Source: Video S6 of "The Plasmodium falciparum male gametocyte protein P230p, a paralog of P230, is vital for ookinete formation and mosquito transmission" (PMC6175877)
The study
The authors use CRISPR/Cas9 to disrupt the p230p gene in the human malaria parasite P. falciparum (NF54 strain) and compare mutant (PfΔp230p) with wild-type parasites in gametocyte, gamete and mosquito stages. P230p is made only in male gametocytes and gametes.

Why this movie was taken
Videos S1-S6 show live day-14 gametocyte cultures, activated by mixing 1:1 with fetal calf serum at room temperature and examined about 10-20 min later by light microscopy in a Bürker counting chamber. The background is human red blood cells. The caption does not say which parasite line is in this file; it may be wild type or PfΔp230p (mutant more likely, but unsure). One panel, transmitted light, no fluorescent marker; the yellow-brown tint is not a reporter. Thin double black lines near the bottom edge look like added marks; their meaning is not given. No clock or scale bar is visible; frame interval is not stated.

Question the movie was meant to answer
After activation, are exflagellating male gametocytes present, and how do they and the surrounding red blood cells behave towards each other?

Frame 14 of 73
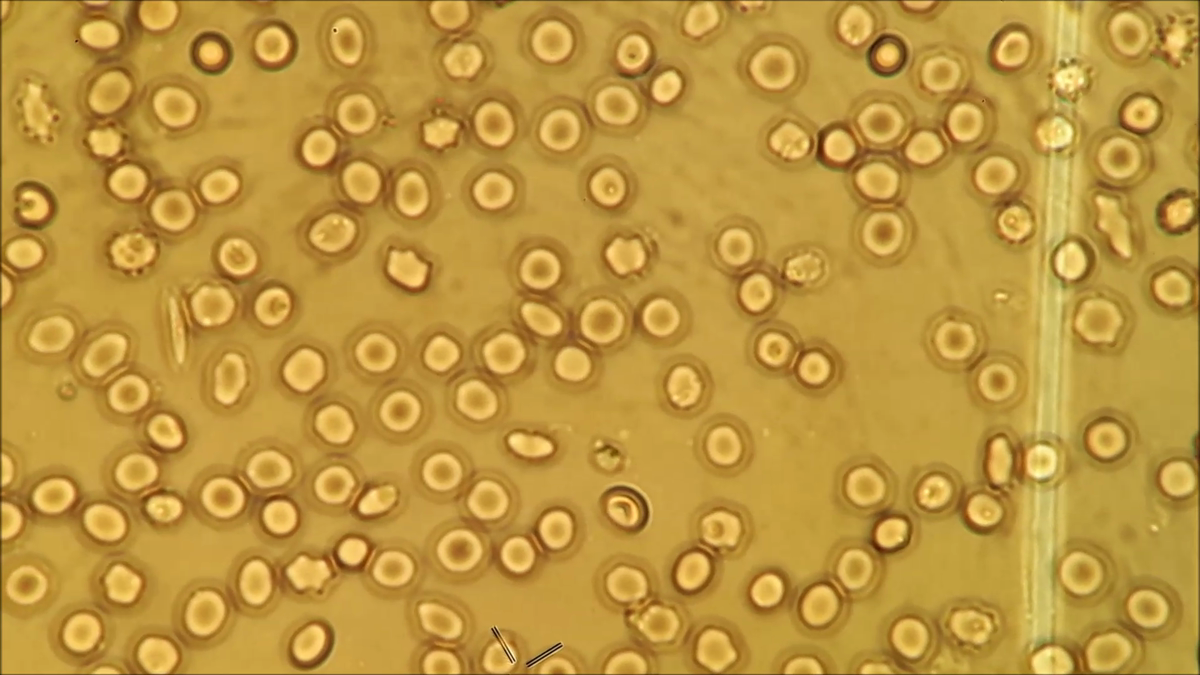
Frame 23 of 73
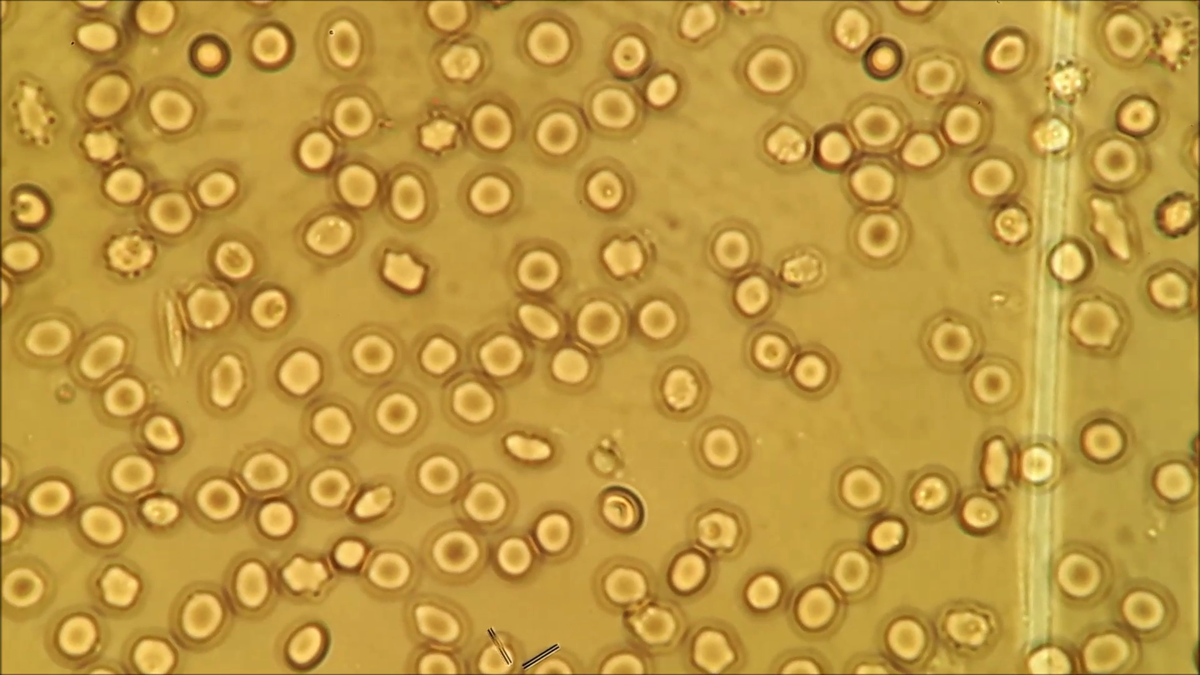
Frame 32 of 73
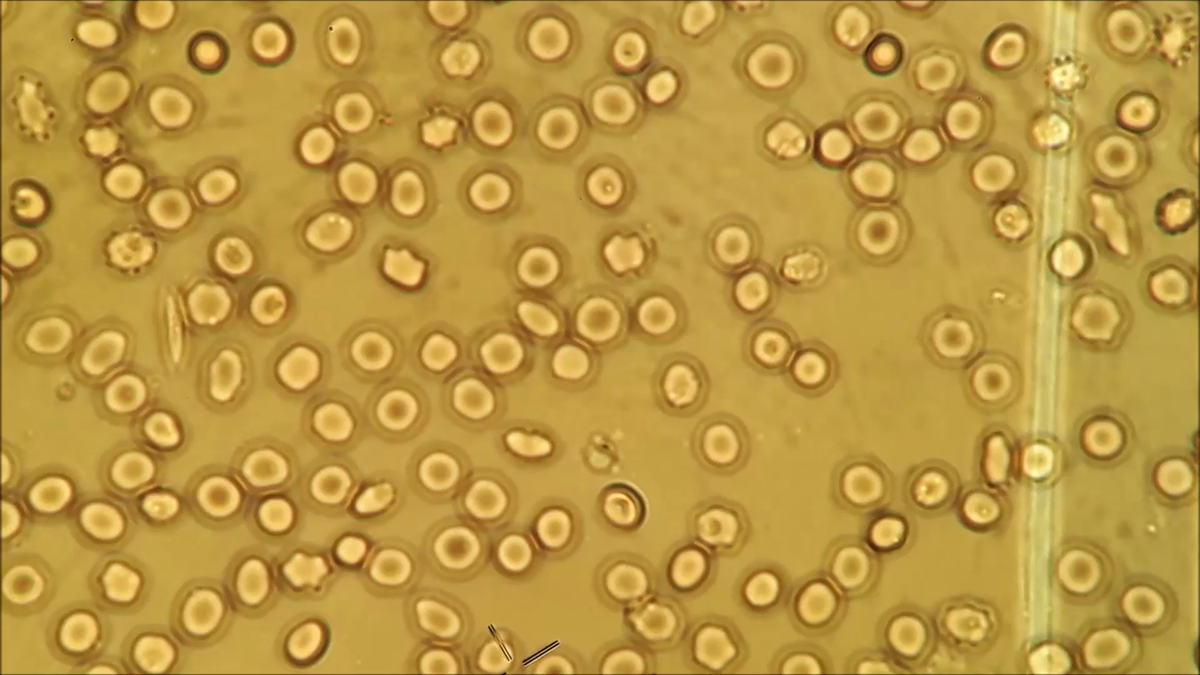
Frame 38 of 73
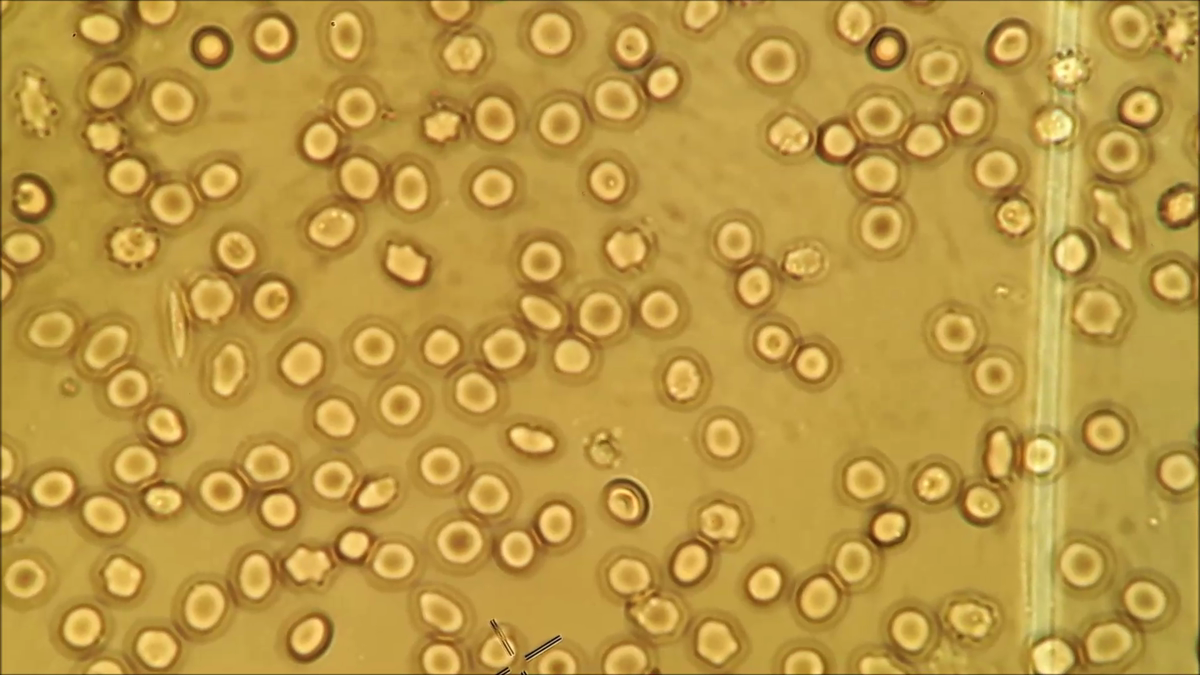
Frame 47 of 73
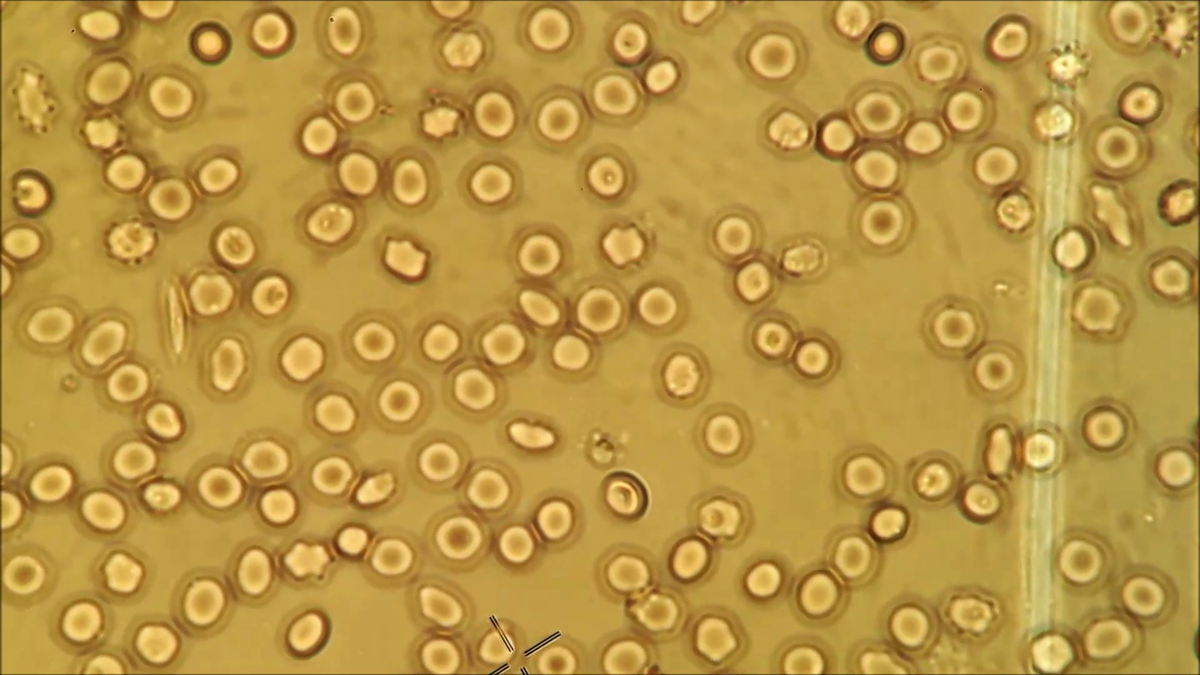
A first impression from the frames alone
An exflagellating male works beside two red cells for the whole movie and captures neither. According to the earlier notes, beaded flagella extend repeatedly and reach the margin of the elongated red cell, and the body reaches the rim of the cup-shaped cell near frame 52. In the contact sheets both red cells keep their places and the body has backed away by frame 73. From other work, wild-type microgametes bind red cells and gather them. Motility without adhesion would be expected if a male surface protein needed for binding were missing. Inference: the line is not stated, the flagella may pass above the cells, and this is one male.

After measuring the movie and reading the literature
A thrashing malaria male captures no red cells
In this film one malaria male cell lashes its flagella beside two red blood cells, nudging them slightly but holding neither, which fits the non-sticking behaviour the source paper already reports for parasites lacking P230p, although the film does not say which line it shows.

What cannot be tested comes first. The file does not name the parasite line, there is no focus series, and no rescue or blind count is possible here. The cause of non-attachment is therefore inferred.

Wild-type Plasmodium falciparum males become sticky on exflagellation and gather red cells into a centre. In S6, the one active male does not. It sends out beaded flagella throughout. A tip reaches the elongated cell's margin in projection near frames 11-17 and 23-24. The body comes nearest the cup-shaped cell near frames 52-57 and is farther away by frame 73. It captures 0 of 2 neighbours. It also defocuses, so contact in depth is unproven.

One correction: the two cells are disturbed. Their jitter ranks first and third of 96, a second segmentation agrees, and each equals or exceeds the maximum or clearly exceeds the median of contrast-matched cells. Against a wider effect, jitter does not depend on distance across the field (p=0.59), the next nearest cells are ordinary, and a possible tug of the elongated cell ranks only 11th. Touch and fluid drag remain unseparated.

The other movies give partial support. Of six males viewed closely in S4, S5 and S6, none gathers a large rosette. Only two, in S6 and S4, are seen not to hold a cell. The other four linger beside or among red cells, so lack of attachment is not shown for them. S3 has about eight small active spots and no large cluster. S3 and S4 are dense, which argues against scarcity of red cells, although their line is also inferred. S1 and S2 show three large clusters, apparently one field filmed twice. One S2 cluster is clearly agitated, another is quiet, and S1 has a small active spot without an obvious cluster.

The source paper states the result: PfΔp230p males exflagellate but do not attach to red cells or form centres, in over 90% of wild-type against under 5% of mutant males. Fig. 2c shows the assay. Supplementary Fig. S2c shows that P. berghei mutants do form centres. Loss of Pfs230 has the same effect, and wild-type adhesion has been imaged.

Verdict: the observation is confirmed for one male, with a small correction. The interpretation is plausible and already published, but not provable from this clip. Only slight jostling of two red cells is left as new, and it is mechanically ordinary.

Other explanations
1. Flagella pass above or below the cells and never touch (about 0.25 for any given approach; compatible with the main reading). FOR: one focal plane; the male defocuses. AGAINST: the two nearest cells jitter beyond their contrast-matched peers, though fluid drag would do the same.

2. Wild-type male not yet in a centre, or too few cells nearby (about 0.15). FOR: line not stated; S6 is sparser than S1/S2; S1 has one small active spot without a large cluster. AGAINST: S3 and S4 are dense and show no large rosettes, but their line is inferred too; >90% of wild-type males form centres.

3. Weak, short-lived adhesion or a tug (about 0.1). FOR: the elongated cell shifts up to about 3 px towards the male, first near frames 15-20; lingering males in S4 and S5. AGAINST: its maximum excursion ranks only 11th, and lingering may be crowding.

4. Registration, contrast or camera artefact (below 0.05). Common drift was removed, other cells were the null, and contrast was matched. The black lines are an eyepiece cross, seen whole in S4 and S5.

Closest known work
PMC6175877 (opened), the source paper: same phenotype, with this video cited among its evidence. What is left as new is only the measured slight jostling of the two nearest red cells by one male.

PMC13196769 (opened), a review citing Eksi 2006: gametes lacking Pfs230 cannot bind red cells. Same phenotype, different gene. Eksi 2006 was not found in the open search and was not read.

PMC8853644 (opened): NF54 microgametes adhere to neighbouring erythrocytes, the expected opposite.

PMC4835847 (not opened; search result only): environment and male gamete motility.

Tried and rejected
Tug of the elongated cell: excursion ranks 11th, not claimed.
Agitation falling with distance across the field: not found (Spearman p=0.59 and 0.23).
Agitation of red cells beside S5 males: one neighbour ranks 1 of 121, but with a low template score (0.77), and most are ordinary.
S4 neighbours: jittery (ranks 1 and 3), but the male overlaps them, so not used.
S2 clusters as a uniform positive control: rejected, since one of three is quiet (0.26).
Template contrast as the cause of the jitter: rejected.
Black lines as annotations: rejected, they are an eyepiece cross.

